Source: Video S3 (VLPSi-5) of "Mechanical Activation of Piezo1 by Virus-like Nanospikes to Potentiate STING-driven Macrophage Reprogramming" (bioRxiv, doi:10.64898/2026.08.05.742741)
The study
The authors make virus-like mesoporous silica nanoparticles (VLPSi) with rigid surface spikes about 5 nm (VLPSi-5) or 30 nm (VLPSi-30) long, and test whether spike length affects calcium signalling, the mechanosensitive channel Piezo1 and immune responses.

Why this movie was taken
It is one of three companion recordings (control, VLPSi-5, VLPSi-30). The text places it with SV40-immortalised human microglial cells in culture, loaded with the calcium dye Fluo-4 (greyscale, brighter when intracellular calcium rises). This one is the VLPSi-5 condition, 100 µg/mL in a calcium-containing salt solution. Single panel, widefield fluorescence, 10x objective, stated as one frame per second for 30 min. The first 5 min are used as baseline; the exact moment of particle addition is not clearly stated. Ionomycin, a calcium ionophore, is added at 1700 s as positive control. The file has 1800 frames. No clock or scale bar is visible in the first and last frames.

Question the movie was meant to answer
Does intracellular calcium change in these cells during exposure to the short-spiked particles, and if so when and in which cells?

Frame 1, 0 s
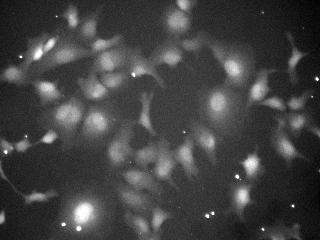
These are immortalised human microglia, brain macrophages that read chemical and physical contact partly through cytosolic calcium. In microglia generally, pumps in the plasma membrane and ER hold free calcium near 100 nM against roughly millimolar levels outside. Calcium can enter through channels such as stretch-gated Piezo1, ATP-gated P2X receptors and store-operated Orai, or leave the ER through IP3 receptors. The experiment asks whether short silica spikes, pressing on the membrane or being engulfed, open any of these routes. Ionomycin later bypasses them to show that the dye can still respond.

The cells appear to be in their pre-stimulus state, adherent and loaded with Fluo-4. Some are spread broadly, while others are spindle-shaped or extend thin processes, so the culture is mixed in shape. All the visible cells glow moderately, brightest over the thick cell body and nucleus and faint in the flat margins. A few compact cells are much brighter; they may hold more calcium, but Fluo-4 intensity also rises with thickness and dye loading, so only each cell's change over time will be informative. The tiny intense spots, many lying outside cells, are already present at baseline and are probably dye aggregates or debris, so they cannot be assumed to be nanoparticles.

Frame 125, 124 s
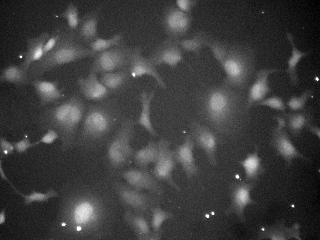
The microglia are near rest: over these two minutes of nominal baseline no cell flashes and no wave passes between neighbours. Influx and ER release seem balanced by pump extrusion and reuptake, with no sign that handling or illumination is setting off the culture.

The main trend is a dimming of most cells by about 14%, steepest in the first minute, with the compact bright cells falling along with the rest. The companion untreated culture dims by a similar amount, so this is probably Fluo-4 bleaching or leakage, or calcium settling after handling; intensity alone cannot separate these. The fall is not quite uniform. The oval upper cell of the central cluster and one of two adjoining cells near the right edge lose almost nothing, and a dim small cell beside them stays level. Since they bleach under the same light, they may already be gaining a little calcium. The brightness of the compact cells is probably still a standing difference in thickness, dye load or resting calcium, as they show no spike of their own.

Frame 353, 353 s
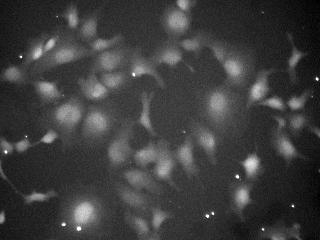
The culture stops dimming and begins to turn around as the recording passes the nominal end of baseline at 300 s. Most microglia reach their lowest Fluo-4 level between about 150 and 380 s, and the typical cell is level from about 200 s. No cell brightens abruptly and no wave crosses the culture, so most cells are still near rest.

A minority is already gaining calcium slowly. The oval upper cell of the central cluster, the adjoining pair near the right edge with the small cell below it, and two cells along the upper right arc brighten by roughly 20 to 40% between 124 and 353 s while others still fade. A leak or channel entry slightly outpacing the pumps would do this. Their climbs start at about 165 to 280 s, before particles could have arrived on the nominal schedule, so spontaneous activity or a response to the recording conditions is as likely.

The thin strand below an upper-central cell is clearest at 353 s, but it is faintly there from the first frame. It is probably an existing fine process of that cell that varies in visibility, rather than one newly extended.

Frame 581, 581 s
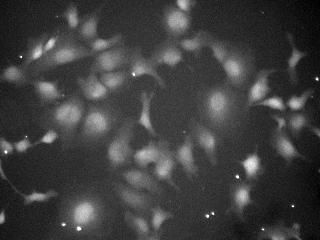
The microglia are leaving their resting calcium balance in a slow, widespread climb. Between 353 and 581 s, 32 of the 44 cells measured brighten by more than 5%, with a typical gain of about 10%. The strongest gains, near 30%, are in the adjoining pair at the right edge, which steps up at about 450 to 530 s, the oval upper cell of the central cluster and the spindle-shaped cell. The large isolated cell still dims slightly. The cell-free gap stays constant while total cell light grows, so neither the lamp nor refocusing explains the rise, and bleaching would oppose it.

A gentle gain in many cells at once, without a wave, suggests that entry or ER leak is slightly outpacing extrusion in each cell. Short spikes could be adding entry through Piezo1 or other channels, but slow conversion of leftover dye to its active form, or stress from the exciting light, would also raise Fluo-4. The untreated companion culture rises too, though less (typically 7% above its 300 s level by 581 s, against 13% here).

Cells keep their outlines, with no rounding, blebbing or retraction that would suggest acute injury. The thin strand beside the upper-central cell returns to its faint early level, as expected of an existing process.

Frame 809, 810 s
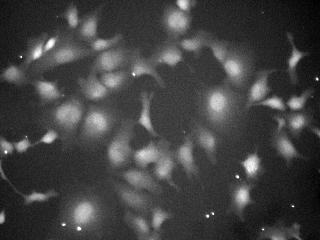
On top of the slow culture-wide climb, single microglia now fire distinct calcium transients. The spindle-shaped cell in the central gap brightens in Fluo-4 at about 619 s, peaks some 70% above its 581 s level, holds from about 660 to 750 s and falls most of the way back by 810 s, staying about 20% higher. Its outline barely changes, so thickening or refocusing is unlikely. A plateau of over a minute suggests continued entry or repeated ER release before pumps and reuptake catch up, but the dye cannot identify the route.

The broad cell across the gap rises from about 620 s and is 40% up by 810 s. A compact cell near the right edge peaks at about 810 s, and a branched cell above it is still climbing steeply. These staggered events, without a wave through intervening cells, favour cell-by-cell triggering.

Most other cells are not at rest: the typical cell gains about 17% in this interval. Particle contact could drive either behaviour, but the untreated companion field also has two cells, of 47, that start steep rises at this stage, so spontaneous activity or released ATP remains possible.

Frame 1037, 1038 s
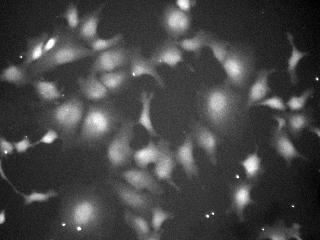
A second single-cell calcium rise is under way while most of the culture keeps loading slowly. In the touching pair of broad cells left of the central gap, the right-hand member has been drifting up with its neighbours, then accelerates in Fluo-4 from about 924 s and ends the interval 29% higher. Its partner gains only about 8% and its outline barely changes, so a focus shift or spreading contact signal is unlikely. A climb over roughly two minutes suggests entry or ER release modestly outpacing the pumps rather than one abrupt release.

The earlier responders recover in part. The branched cell near the right edge peaks at about 860 s and then falls by a third; the compact cell below it and the broad cell across the gap also decline, all staying above their levels before their transients. The spindle-shaped cell makes a small second rise around 890 to 950 s. These recoveries show that clearance still works and argue against lasting membrane damage.

The typical cell gains another 11%, so the background is rising, not dimming. In the untreated companion culture the typical gain over the same time is only about 4%, which fits a particle effect but comes from a single field.

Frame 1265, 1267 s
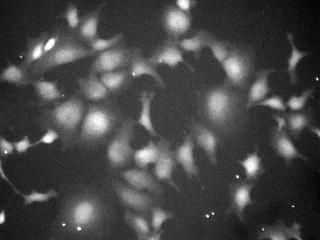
The right-hand cell of the broad pair has moved from climbing to holding an undulating calcium plateau. Its Fluo-4 signal crests at about 1090 s, eases by some 5% to about 1200 s and crests again at 1267 s, while its touching partner changes little. Calcium entry or repeated ER release is therefore roughly matching extrusion at a new set point. In human microglia, store-operated entry can hold a plateau for minutes after an initial store release (PMC1097754), so it is one plausible source here.

The small oval cell in the cluster just above brightens by about 15% to 1240 s and then eases, without a wave linking it to its neighbours. The broad cell across the gap has stopped falling and is almost level. Across the culture the slow climb continues but is weaker, about 5% for the typical cell.

The thin strand below the upper-central cell becomes clearer as its parent cell brightens, while the edges of other cells are no sharper. It is therefore more likely a fine process filling with dye signal than a structure coming into focus. Cells keep their shape, without visible injury.

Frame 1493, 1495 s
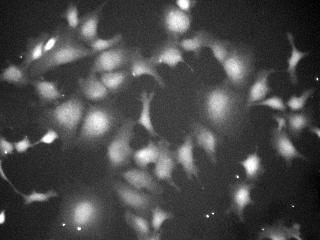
The right-hand cell of the broad pair settles slightly and then holds its calcium plateau. Its Fluo-4 signal comes off the 1267 s crest by about 5% by 1340 to 1381 s and is flat from there to 1495 s, far above its early level. Entry or repeated ER release is thus still matching extrusion; this is a steady set point, and there is no sign yet that the source is shutting off.

The branched cell near the right edge begins a second, smaller rise after about 1400 s and is about 20% up by 1495 s, showing that a recovered cell can be triggered again. The spindle-shaped cell stays near level, and the broad cell across the gap drifts upward by several percent with the rest.

The culture-wide climb goes on at about 6% for the typical cell, with no wave and no loss of shape. The culture therefore approaches ionomycin with most cells above, not at, their 300 s calcium signal. The untreated companion culture has also risen, but less, so the short spikes may add to a drift that occurs without them.

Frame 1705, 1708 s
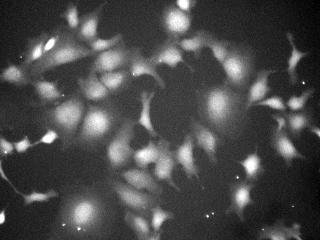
The microglia hold their raised calcium signal up to the nominal ionomycin addition at 1700 s, with the slow climb adding only about 4% to the typical cell. The right-hand cell of the broad pair stays flat on its plateau, so it keeps a raised set point rather than returning to its early level. The left member of the adjoining pair near the right edge climbs by about 12% from roughly 1550 s, and a small cell at the foot of the central cluster starts upward at about 1670 s; otherwise no cell starts a distinct transient, and outlines are stable.

The solution is disturbed at about 1705 s: the whole field dims briefly and a loose bright speck near the right-hand cells jumps to a new spot, as expected of fluid being added. By 1708 s the lowest elongated cell of the central cluster and the large isolated cell beside it are up by only 5 to 7%, perhaps the first entry of calcium. Ionomycin must mix, reach the cells and partition into their membranes before carrying calcium inward, so the near-absence of a culture-wide rise this soon does not mean the control has failed.

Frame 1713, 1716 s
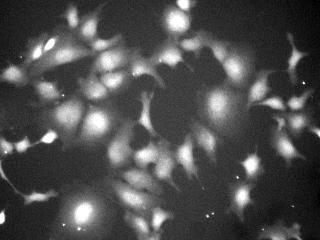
Calcium is now flooding into microglia across the culture, most likely as ionomycin begins carrying it through their membranes. The lowest elongated cell of the central cluster and the large isolated cell beside it lead: by 1711 s their Fluo-4 signals are up by about 29% and 16%, and by about 1717 s the elongated cell is up by over 60% while the isolated cell has reached the recording's ceiling. The right-hand cell of the broad pair and the round cell at the top reach it at about the same time. Outlines hold, so this is not contraction or thickening.

The rise is graded rather than confined to these cells. By about 1717 s three quarters of the cells measured are more than 5% above their level just before addition, the left-hand broad cell by about 11% and the spindle-shaped cell by about 6%. Responses tend to start later farther from the leading pair, but only loosely, so uneven arrival of ionophore plus differences in uptake and pumping fit better than a wave passed between cells. Release from ER stores may add to entry. The right-hand broad cell's fresh rise shows that its plateau had not saturated the dye.

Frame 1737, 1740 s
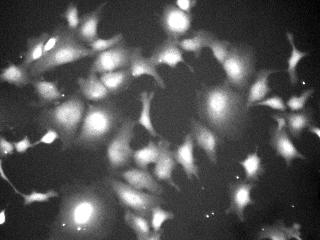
The rest of the culture joins the ionomycin response over these 24 s, more slowly than the leaders. About 40 s after nominal addition, nearly all the cells measured are more than 5% above their level before it, and the typical gain has doubled from about 9% to 18%. The left-hand broad cell is up by about 22% and the spindle-shaped cell by about 13%. Ionophore entry and store release are therefore exceeding extrusion almost everywhere, at rates that differ from cell to cell.

The large isolated cell and the round cell at the top are clipped over their bodies, but the unclipped zone around each keeps brightening, so both are probably still loading. The right-hand broad cell and several other bright cells have also reached the ceiling, so their apparent levelling says nothing about calcium. The lowest elongated cell has nearly flattened below the ceiling, a true balance of entry and removal or the dye approaching saturation.

Delayed arrival, lower ionophore uptake or stronger pumping could each explain the slow cells. The positive control works across the culture, with graded size.

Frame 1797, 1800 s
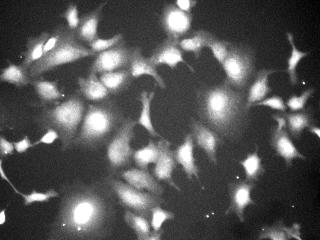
The microglia keep filling with calcium to the end of the recording, about 100 s after nominal ionomycin addition. The typical cell is now about 28% above its level just before addition, up from 18% at 1740 s, and 38 of the 44 cells measured have gained over 15%. The slowest responders gain most in this last minute: one of the adjoining pair near the right edge, a cell in the upper right arc and the branched cell end 35 to 50% up. The left-hand broad cell reaches about 27% and the spindle-shaped cell about 19%.

The large isolated cell, the round cell at the top and about a dozen others are clipped, so their apparent plateaus and small gains understate the calcium. The zone around the isolated cell brightens a little more, from its flat skirt or glare from its thick body. The lowest elongated cell dims by about 4% from its peak, probably because its pumps are regaining ground or its released store is exhausted.

A response in almost every cell shows that the dye could still report a rise, so the cells' earlier behaviour can be read as calcium signal with the usual limits of a single-wavelength dye. What that rise owes to the short spikes or Piezo1 this movie alone cannot say.

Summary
The microglia hold cytosolic calcium low by balancing entry and ER release against pumps and reuptake, while Fluo-4 reports shifts in that balance. In the nominal baseline most cells dim by 10 to 20% and level off by about 200 to 300 s; a few near the right edge, in the upper right arc and in the central cluster already start to brighten. From about 350 s nearly the whole culture climbs slowly, without a wave: by just before 1700 s the typical cell is about 1.7 times its 300 s level. Total cell light rises while the cell-free gap stays constant, so focus and lamp do not explain this.

Single-cell events ride on the climb. The spindle-shaped cell fires at about 619 s and largely recovers by 810 s; a compact and a branched cell near the right edge peak at about 810 and 860 s; the right-hand cell of the broad pair accelerates from about 924 s and holds a plateau to 1700 s. Cells keep their general outlines. Ionomycin, nominally at 1700 s, raises calcium in almost every cell, first clearly at about 1711 s, to different degrees and with clipping in the brightest.

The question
Partly answered. Intracellular calcium signal does change during the nominal exposure: a slow rise in nearly all cells (42 of 44 more than 20% above their 300 s level before ionomycin), plus transients in a few. The untreated companion field shows a similar early sag, then a weaker rise (typically 1.3 times, 27 of 47 cells above 20%) and about as few steep events (2 of 47 cells, against 3 of 44 here). The 30 nm-spike companion rises about as much as this one (1.6 times) but has many more steep rises (17 of 57 cells). The short-spike culture therefore differs from control mainly in the slow rise and from the long-spike culture mainly in abrupt events. This is one field per condition, with different starting brightness and clipping, so it is suggestive only. Particle arrival leaves no visible mark, some climbs begin before 300 s, and nothing here reports Piezo1, although this microglial line expresses it (PMC9199162).

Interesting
1. The slow rise may be true calcium loading, from modest channel entry or ER leak, or continued activation of leftover dye or light stress, which could also act in the control. Confidence is high that the signal rises, moderate that it is calcium, low that particles cause it. Test with a ratiometric dye, calcium-free medium, a Piezo1 inhibitor and replicate fields.

2. Responses differ in duration: the spindle-shaped cell largely recovers within minutes, whereas the right-hand broad cell holds a plateau for over ten minutes. Store-operated entry can hold plateaus of minutes in human microglia (PMC1097754). Confidence is high for the difference, low for the mechanism. Test with Orai, P2X and Piezo1 inhibitors.

3. The large isolated cell starts near the recording's ceiling, loses about 30% by 581 s, hardly joins the slow rise and is then among the first to respond to ionomycin. It may have begun with raised calcium that it was clearing, or a large dye load. Confidence is high for the pattern, low for the cause. Test with a calcium-insensitive co-loaded dye and minimum/maximum calibration.

4. The thin strand beside the upper-central cell is present from the first frame and becomes clearer as its parent cell brightens, so it is probably an existing process rather than a new one or a drifting fibre. Confidence is moderate. Test with a membrane marker and z-stacks.

